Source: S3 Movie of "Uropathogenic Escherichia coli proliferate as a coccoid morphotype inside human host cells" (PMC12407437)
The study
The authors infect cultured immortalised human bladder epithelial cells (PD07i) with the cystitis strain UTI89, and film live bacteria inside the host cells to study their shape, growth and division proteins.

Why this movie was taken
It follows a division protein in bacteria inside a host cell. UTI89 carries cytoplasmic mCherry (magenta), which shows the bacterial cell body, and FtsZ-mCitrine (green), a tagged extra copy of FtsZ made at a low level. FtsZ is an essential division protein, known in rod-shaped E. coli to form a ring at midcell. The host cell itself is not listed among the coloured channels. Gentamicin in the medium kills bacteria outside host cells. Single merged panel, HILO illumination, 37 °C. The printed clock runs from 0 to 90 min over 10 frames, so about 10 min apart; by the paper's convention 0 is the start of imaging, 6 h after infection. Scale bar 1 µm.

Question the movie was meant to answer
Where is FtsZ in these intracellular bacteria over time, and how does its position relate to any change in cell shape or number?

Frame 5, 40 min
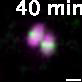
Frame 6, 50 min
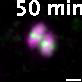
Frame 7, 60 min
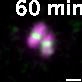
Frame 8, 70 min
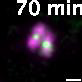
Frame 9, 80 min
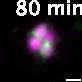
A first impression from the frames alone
Aligned FtsZ planes in touching bodies turn a pair into a compact cluster of four. Seen: by 50-60 min each body has an FtsZ band across its longer axis. The two bands lie nearly end to end and roughly perpendicular to the junction, and mCherry lobes then separate at those sites into a 2x2 group. Known: rod-shaped E. coli divides in parallel planes, while round mutants can change plane because Min follows the longest axis. Inference: if the junction is the previous septum, UTI89 has turned its plane by about 90 degrees between generations inside the host. The daughters look nearly round, so the next plane may turn again. The birth of the starting pair was not filmed, and two rods that slid side by side would give the same geometry.

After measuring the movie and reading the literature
Side-by-side bacteria divide into a compact foursome
Two short bacteria already lying flank to flank inside a bladder cell each divide across their own long axis and make a tight group of four; how they came to lie side by side was not filmed, so a turn of the division plane is not shown.

The deciding test cannot be run. To say that a division plane turned, one must see two successive septa in a lineage; none of the six movies viewed shows this clearly, and the birth of this pair was not filmed. What follows concerns one pair in one host cell.

Seen: in 2 of 2 bodies an FtsZ band forms at mid-length, 76-87° from that body's long axis at 40-60 min (6 of 6 measurements). The bodies lengthen at constant width and split into lobes, and facing lobes approach from 0.94/1.09 to 0.69/0.84 µm, giving a compact rhomb. The bands are roughly parallel but not end to end: each is 22-43° off the line joining them. At 0 min the bodies already lie flank to flank, with long axes 88° and 71° from the line joining them. The bands therefore follow existing shape, and need no special rule. One frame (10 min) has FtsZ toward one end of B.

Other movies: S1 contains the same pair at the same times (correlation 0.952-0.976, best or tied in 8 of 10 frames), so independent repeats are 0. In-line neighbours divide in parallel planes in 2 of 2 pairs: S4, with FtsN bands within 10° of each other in 7 of 8 frames and 17° in the last, and the S2 top row. Their sister relation is assumed.

Evidence against my preferred origin, sliding sisters, must be stated. No full slide was seen. The S4 chain stays straight, the S2 row stays in line, and only 1 of 2 S2 daughter pairs turns notably, by about 28°. In S1 the A daughters end almost unrotated. Sliding is thus an inference, about 50%; separate bacteria or other packing takes about 35%; a true turn about 8%.

The source prints this movie as Fig 2b and says rings are 'always in the same plane as Z-rings from previous divisions', though Fig 3d is one example. Similar side-by-side pairs giving compact groups are in Fig 1b and S5 Fig for a second strain. Several supplementary figures, on sizes, expression and controls by title, were not opened.

Nearest known is PMC2818839: on agar 79 of 83 E. coli daughter pairs slid side by side, giving four-cell arrays; none did in liquid. The same foursome thus arises without a plane turn. Whether host cytoplasm permits sliding is untested. What remains new is only the setting. A decisive test is filming one bacterium through two divisions in three dimensions with the old septum marked.

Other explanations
1. True turn of the plane by about 90°. For: flanks face, daughters nearly round, no slide filmed, irregular MinD movement in cells under about 1.3 µm (paper; S6). Against: bands follow the existing long axis in 2 of 2 bodies; 2 of 2 in-line pairs elsewhere keep parallel planes; authors' 'always in the same plane'. About 8%. Not excluded.
2. Unrelated bacteria lying together. For: many bacteria near this host cell in S1. Against: the two divide within about 10-20 min of each other, which fits sisters but proves nothing. Included in the 35% above.
3. Projection: tilt or depth makes planar angles mislead. For: unequal lobe brightness; 10 min is dim in both S3 and S1. Against: lengthening, band narrowing and lobe splitting agree in plane. About 5%.
4. Display, bleed-through or compression giving false bands. Against: the channels differ, few clipped pixels, band-to-spot sequence in A, separate panels in Fig 2b. About 2%.

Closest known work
PMC2818839 (passages opened) is nearest: K-12 daughters on agar slide side by side in 95.2% (79 of 83) and form 4-cell arrays after the second division; 2.7% on hyaluronic gel, none in liquid. Same geometry without a plane turn; differs in being rods on gels, not short bacteria inside host cells.
PMC12407437 (opened; the source): same cells and figure, states conserved planes, no septum angles.
PMC5856753 (abstract only): polar adhesion drives daughter rearrangement.
PMC7427965 (abstract only): S. aureus, each plane perpendicular to the last; different organism.
PMC1484588 (abstract only): stochastic Min model including spherical E. coli mutants.
Recalled, not found: older reports of alternating planes in spherical E. coli; leads only.
Left as new: only the setting (inside a host cell), in one pair.

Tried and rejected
Looked for the pair's birth in S1: same pair, same start, so it adds only 100-120 min, when the four stay compact and no new plane can be read. Counting S1 as a replicate was rejected: time-matched correlation 0.952-0.976, the best or joint best time in 8 of 10 frames; the 0 and 10 min frames score slightly higher at other times (0.968 against 0.965; 0.960 against 0.952), so identity rests also on shape, the shared dim second frame and layout. S2: no daughter in the top row clearly divides again by 490 min. Band collinearity rejected (22-43° off). Angles at 70-90 min not used. S5 has one body and S6 is 168 s, so neither tests the claim. The B end spot at 10 min (one frame) not pursued.

